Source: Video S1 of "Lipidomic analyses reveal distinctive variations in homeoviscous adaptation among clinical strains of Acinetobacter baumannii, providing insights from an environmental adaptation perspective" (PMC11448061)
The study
The authors compare six clinical strains of this bacterium grown at 37°C (body temperature) and 18°C (an environmental temperature), measuring membrane lipids, growth, biofilm formation and surface motility.

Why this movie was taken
Plate assays of twitching motility, a surface movement that relies on type IV pili, measure only the size of the zone reached, so strain AB5075 was also watched under the microscope. Exponential-phase bacteria were inoculated by piercing LB agar in a glass-bottomed dish and filmed after 4 h of incubation. The file caption and supplementary legend give 37°C for this movie; the main text cites the two videos in the opposite order, so the temperature is not fully certain. Single panel, differential interference contrast (DIC), grey, no fluorescent marker; strain and temperature are not printed on the frames. Magnification X100, one image every 2 s for about 2 min; printed clock 00:00 to 02:02 (min:s). Scale bar 5 µm.

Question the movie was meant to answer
Do individual bacteria change position over two minutes under these conditions, and can any movement be told apart from growth?

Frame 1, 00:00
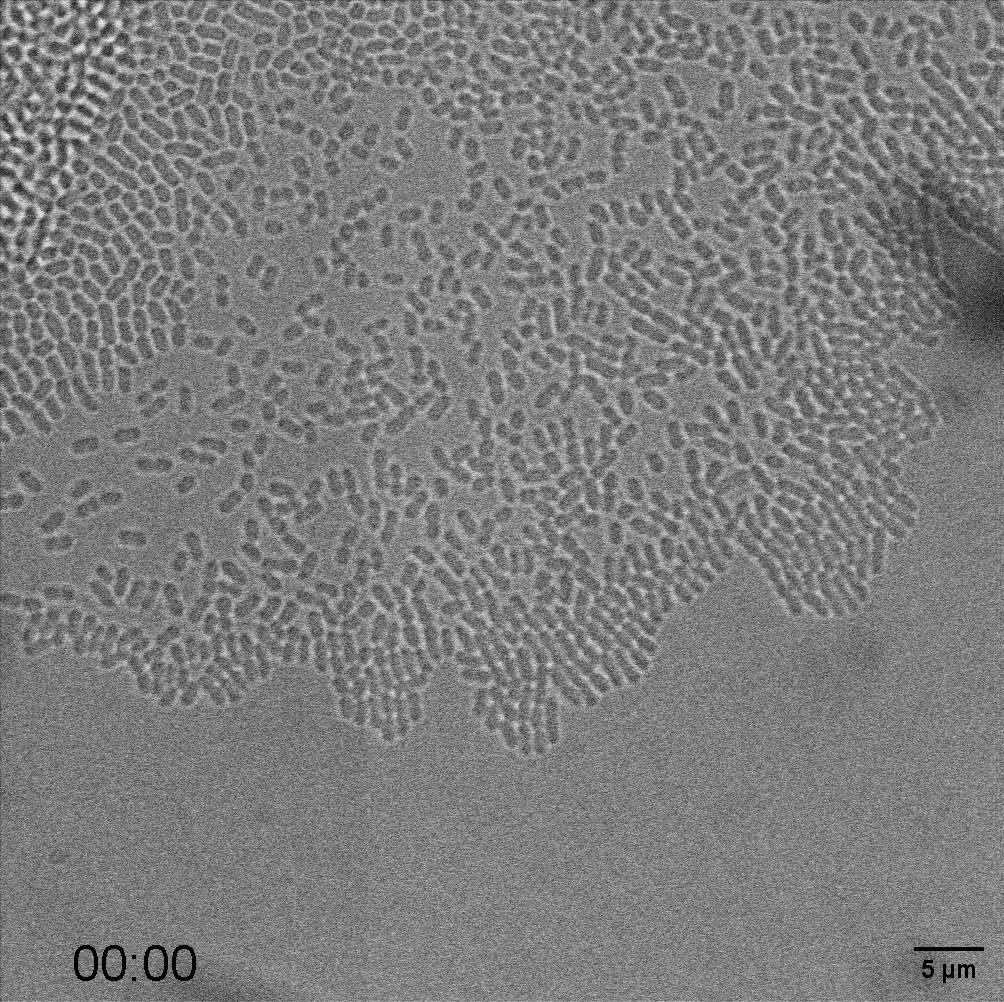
*Acinetobacter baumannii* is a short, rod-shaped bacterium without flagella. In twitching species, a cell extends type IV pili, their tips grip a surface or neighbour, and motor ATPases retract the fibres, dragging the cell forward in short pulls. Piercing the agar probably placed these bacteria in the thin, moist space between gel and glass; in *Pseudomonas aeruginosa*, glass supports twitching on LB agar better than untreated polystyrene does (PMC11423576). Pili are not resolved in DIC, so only cell displacement can report them. The test rests on timescale: with a doubling time of perhaps 20–40 minutes, a cell about 2 µm long should lengthen by only about 0.07–0.15 µm in two minutes, and by less if growth is slower, as the roughly 2 h doubling reported for AB5075 in one broth study would imply (PMC12382802). Larger, independent shifts or turns would point to motility, although growth can add up to a bigger push in packed groups.

After 4 h the population has spread mostly as a single layer, with a crowded, probably stacked region in one corner. At the front, cells pack into lobes, many lying side by side with their long axes pointing outward, like the advancing rafts of other twitching bacteria. Behind them, cells are scattered singly and in pairs, some constricted or end to end, suggesting recent division. Growth alone would tend to leave a packed sheet, so these gaps hint at earlier dispersal, but one frame cannot show movement.

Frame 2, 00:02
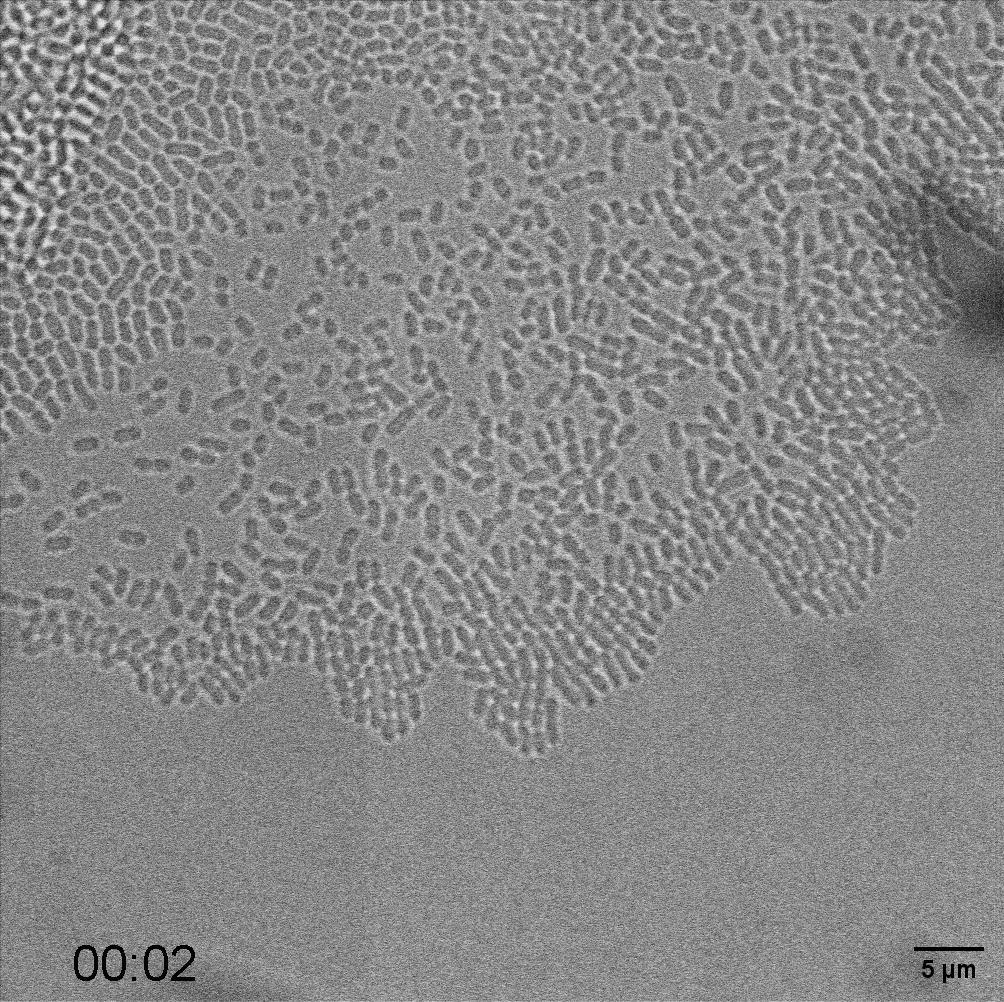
Most of the population holds its place over these two seconds. The lobed front has not advanced measurably, and its side-by-side cells keep nearly the same neighbours and headings. Most scattered cells and end-to-end pairs behind it can also be matched one to one. A few loosely packed cells in the interior may have shifted or turned by a fraction of a cell width, but these changes are close to the noise, and one interval cannot show whether they persist.

Growth would lengthen each cell by only a few nanometres in this time, so it cannot explain any visible shift. A real one would probably come from pilus retraction, passive jostling or fluid flow.

In other twitching species, a freely pulled cell moves at roughly 0.1–1 µm/s, so a steady pull at the upper end would show here. Most cells were therefore probably idle, slow or held by opposing pili and neighbours. The gaps remain only a hint of earlier dispersal.

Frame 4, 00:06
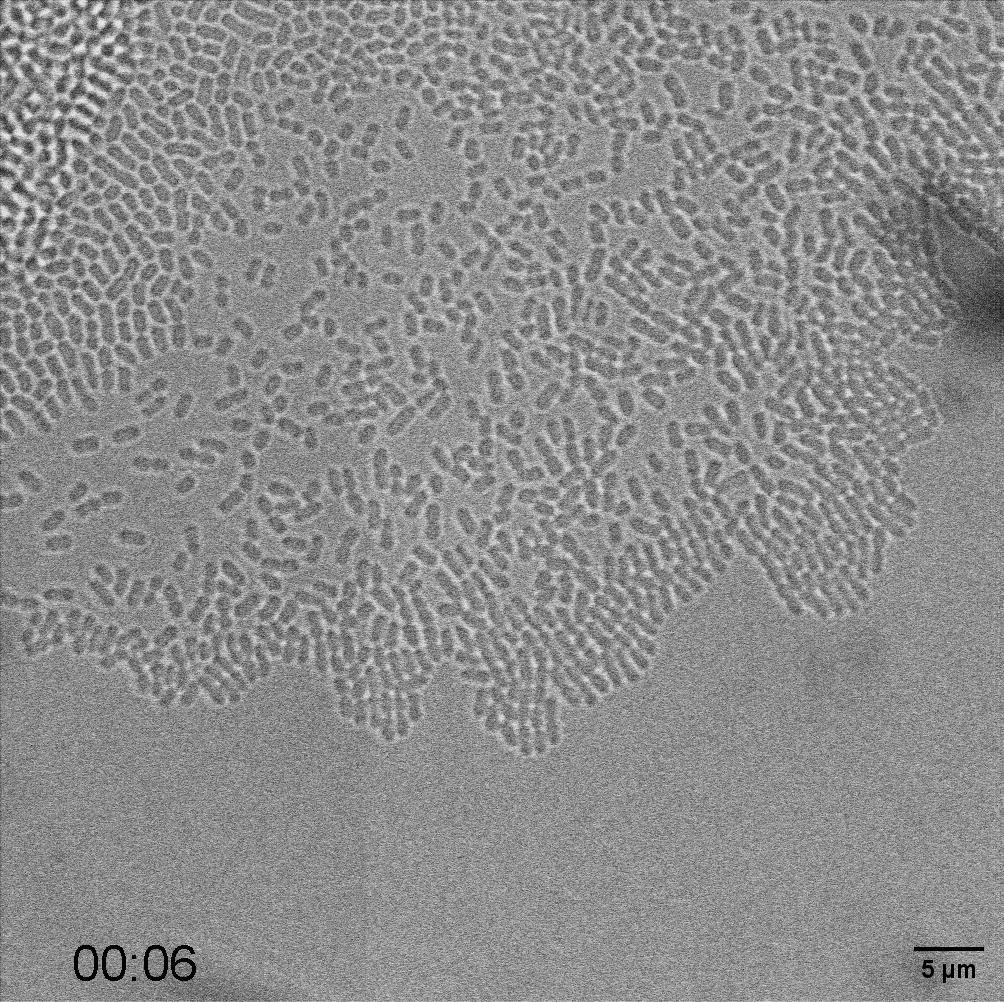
A minority of the bacteria are changing position, each largely on its own, while the population as a whole stays put. In the loosely packed interior, some cells and small clusters have shifted, turned or opened and closed gaps by roughly half a cell length or more in four seconds, beyond the marginal changes seen earlier. Growth would add only a few nanometres per cell in that time, so it cannot account for these moves.

Near neighbours often stay still, and many well-separated single cells and pairs barely move. This argues against fluid flow or stage drift, which would carry nearby cells together, and against simple thermal jiggling, which should affect the freest cells most. Intermittent pilus pulls, including on neighbours, are the likeliest cause, with some cells perhaps pushed passively.

The lobed front has not measurably advanced, and its cells remain in register, probably because close side-by-side contact restrains them. Motility here therefore looks patchy, with local rearrangement but no net spread yet.

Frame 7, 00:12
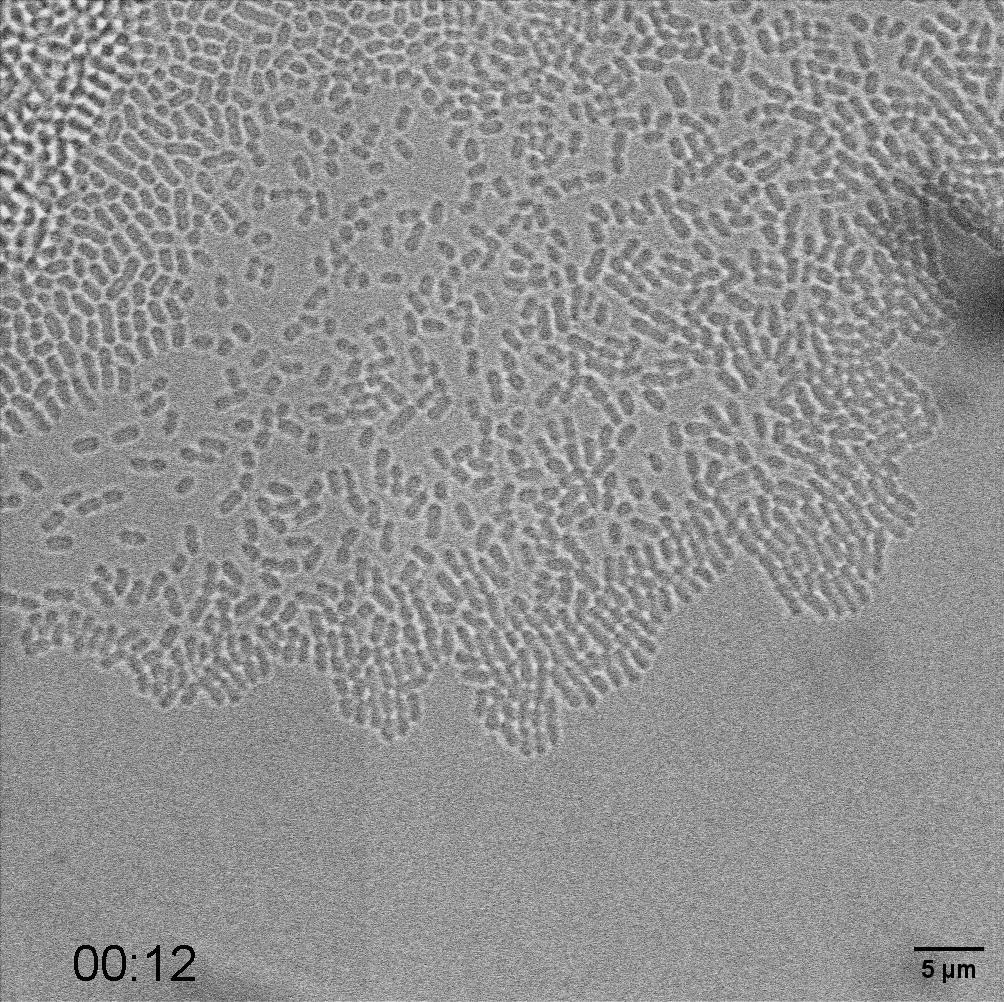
A subset of bacteria keeps rearranging through a population that is mostly still from one second to the next. In the open space beside the packed sheet, one nearly upright cell slides about 1.5 µm past a small group between 00:06 and 00:10, reaching roughly 0.5 µm/s, and then stops. A shorter cell farther along the sheet moves about 1 µm toward it over the same six seconds, while most single cells and end-to-end pairs nearby stay put. These speeds fit twitching reported in other species and are far beyond growth, and the abrupt stop looks like a pull that ended.

In the crowded interior, short cells swap partners and regroup into small chains and angled clusters. These moves lack a common direction, as expected if each cell's pili pull on whatever they happen to grip, perhaps including neighbours. One caution on the earlier argument: still, isolated cells may simply be stuck to the surface, so they only weakly exclude thermal motion of looser ones.

The lobed front and dense sheet keep their outlines, so this activity is still producing no measurable spread.

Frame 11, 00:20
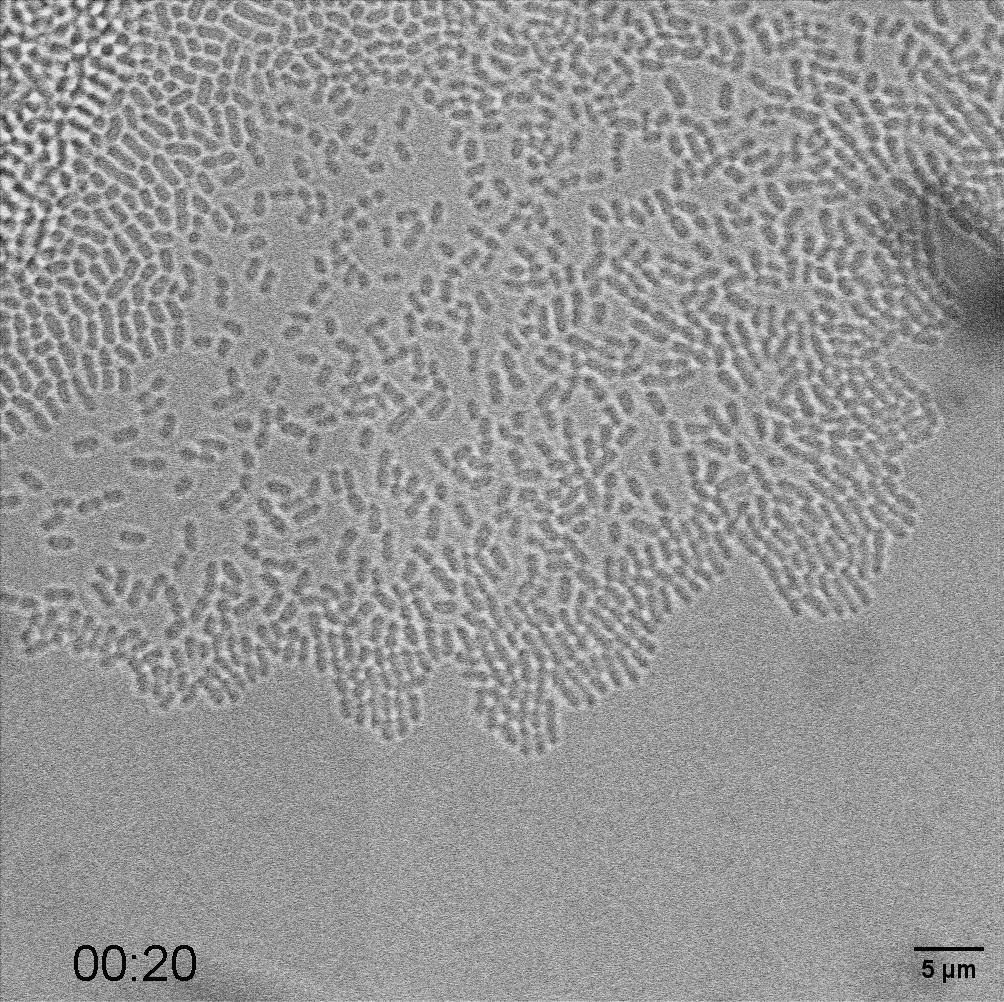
The bacteria are resting between moves as well as moving, and the contacts they form can loosen quickly. In the open space beside the packed sheet, the cell that slid at 00:06–00:10 now stays within a few tenths of a micrometre until about 00:20. Nearby, two cells that lay side by side at 00:12 have slipped out of register and tilted by 00:20, while the well-separated single cells hardly moved. In the denser interior, some short cells change neighbours within a single two-second step. Brief moves of about a micrometre or less, followed by little further travel, fit pili that grip, retract and release. Pulls in opposing directions would reshuffle neighbours without carrying them far. Loosely attached cells being jostled thermally or by neighbours could contribute.

The front still keeps its outline and alignment despite the activity behind it. Besides side-by-side contact, its cells may be held by the wedge where agar meets glass. In *Pseudomonas aeruginosa* twitching beneath a gel, rafts lead the advance and the expanding biofilm cuts furrows into the gel (PMC5253354), so interior motility need not produce immediate spread.

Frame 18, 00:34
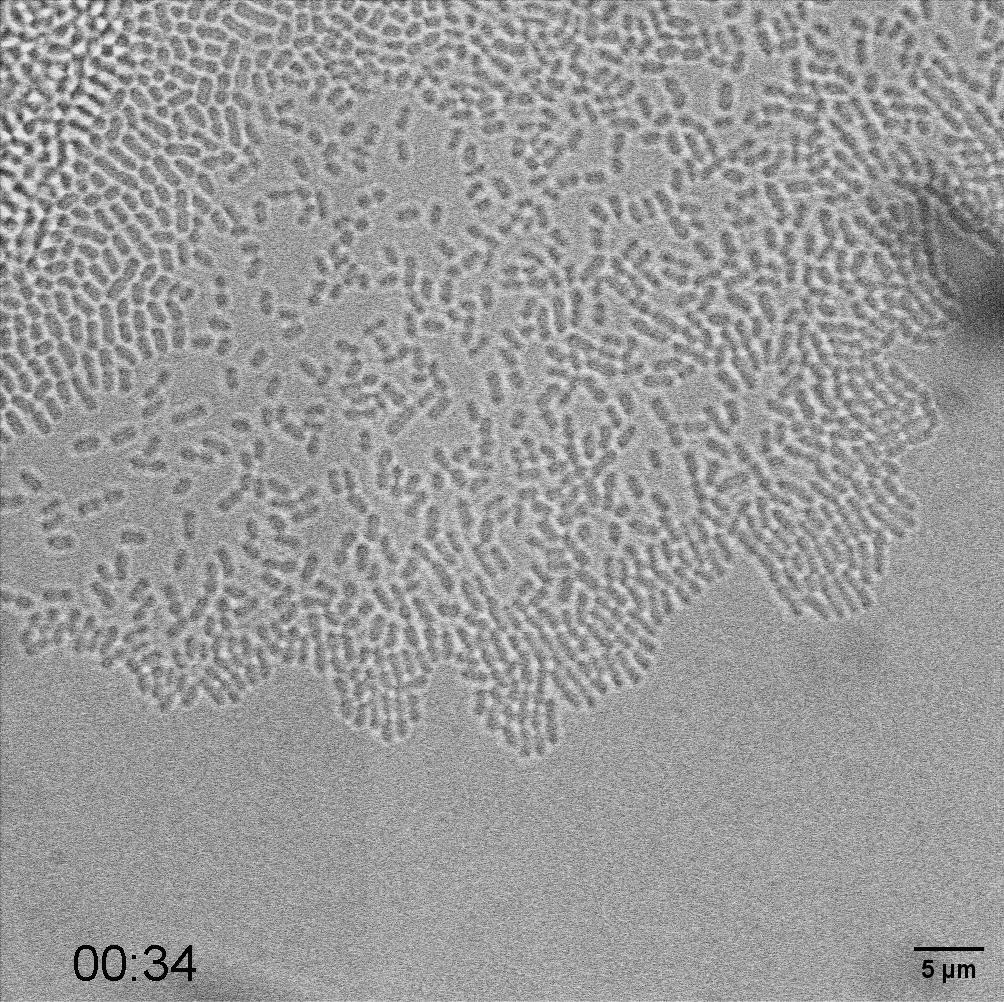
Individual bacteria move both in short bouts separated by rests and in longer steady runs. Beside the packed sheet, the cell followed since 00:06 jumps about 0.7 µm between 00:20 and 00:22, then about 1.1 µm between 00:24 and 00:26 while turning by roughly 30°, and afterwards stays within about 0.1 µm. Thermal jostling of a loose cell should continue from frame to frame, so a burst followed by a pause better fits a pilus gripping, retracting and then letting go or holding the cell taut. Close by, a longer, probably dividing rod begins at about 00:24 to glide along its own axis and covers nearly 3 µm by 00:34, at roughly 0.3 µm/s, as repeated pulls from one end could produce.

In the interior, a small group persists until about 00:32, then breaks up within two seconds, probably as some members join the cluster nearby. A few cells at the rear of the front have also come to lie in the gap behind it, so movement is not only outward.

Many isolated cells and pairs remain fixed. The lobes keep their shape but lie about 0.1–0.2 µm farther out than at the start, close to the limit of detection. Expected growth, perhaps 0.02–0.04 µm per cell, remains too small to explain the single-cell moves.

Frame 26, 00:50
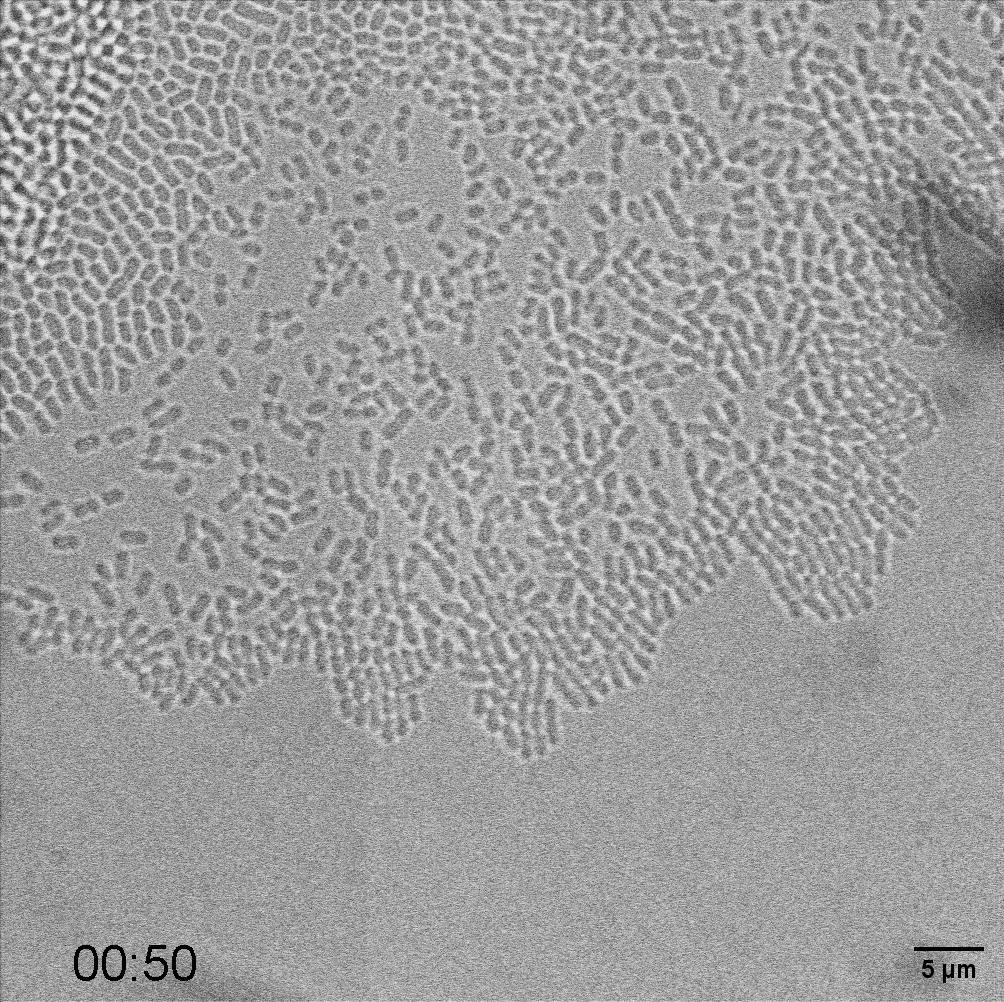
Some bacteria are now settling into contacts that last, rather than only swapping partners. In the open space beside the packed sheet, the long rod that has been gliding since 00:24 reaches a single cell, having travelled about 4 µm. By about 00:42 the two lie side by side, and they stay so through 00:50. A little nearer the front, separate cells draw into a small angled group by about 00:44, and it also persists. This qualifies the picture of short-lived groups: some dissolve within seconds, others hold for at least six to eight.

Pili gripping a neighbour could have reeled the rod in, after which tension, surface adhesion or a thin water film's capillary pull might hold the pair. DIC cannot tell these apart, and a chance encounter is possible.

The front is not quite still. Its lobes creep outward by a few hundredths of a micrometre in this interval, and from about 00:40 cells start to push into the notch between the two middle lobes, whose rim has moved about 0.2 µm. Elsewhere in the interior, cells vacate small gaps and line their edges, while some isolated cells stay fixed. Growth should add only 0.01–0.02 µm per cell here, so the approach of the rod cannot be growth.

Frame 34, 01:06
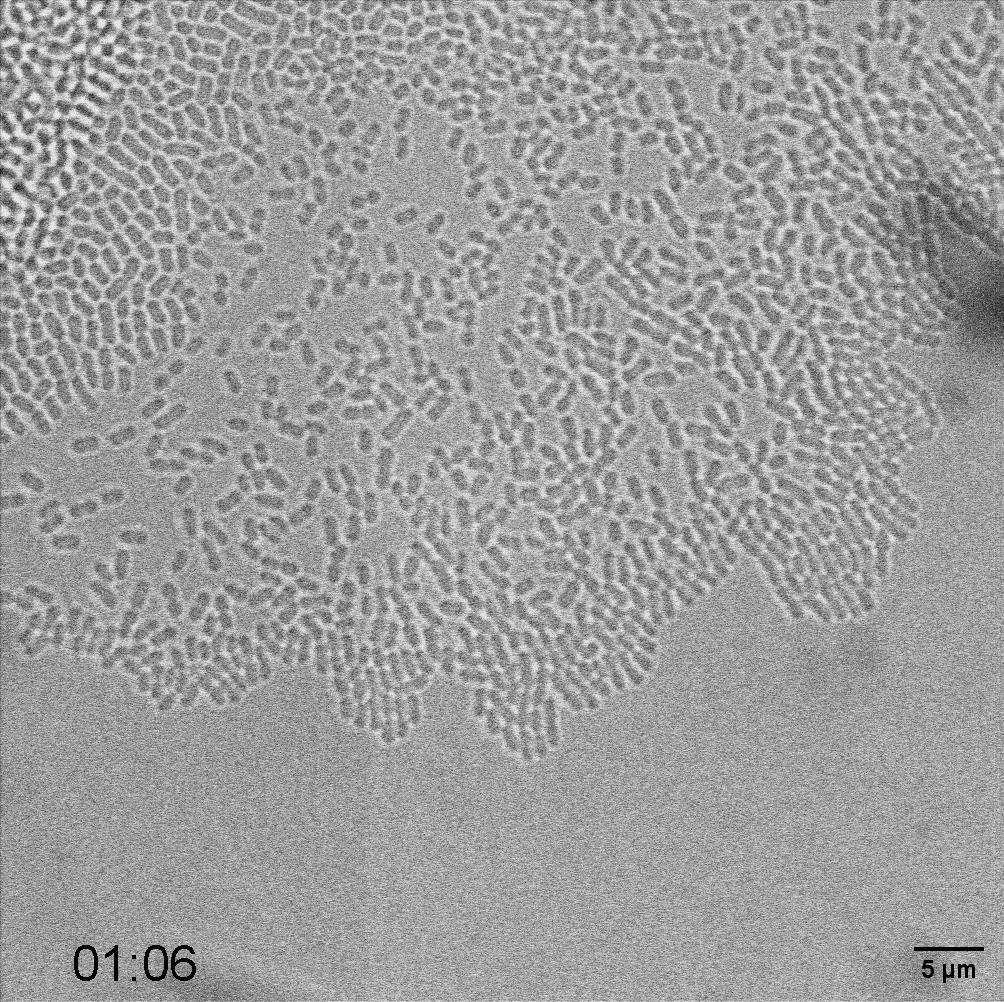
The bacteria keep trading places, and local gathering now leaves open ground beside it. In the denser interior, several upright cells line up side by side in a short comb by about 00:58, and the comb is still there at 01:06. Next to it, small gaps have merged into a more continuous cell-free lane, with cells along its edges. With the territory growing very little, cells that draw together must open space elsewhere. Pili pulling on neighbours, then close packing of the rods, would probably produce both features, though passive crowding could help align them.

Contacts still break as well as hold. In the open space beside the packed sheet, a short cell and the upright cell it touched at 00:50 draw about 1 µm apart by 01:06, whereas the side-by-side pair nearby stays together.

The front advances slowly and unevenly. Its lobes now lie about 0.2–0.35 µm beyond their starting positions, still in register. In the notch between the middle lobes, an outward-pointing cell pushes between crosswise ones, carrying the rim about 0.3 µm farther in 16 s. Growth, roughly 0.01–0.02 µm per cell in this time, cannot account for the interior rearrangement or, cell by cell, for the notch.

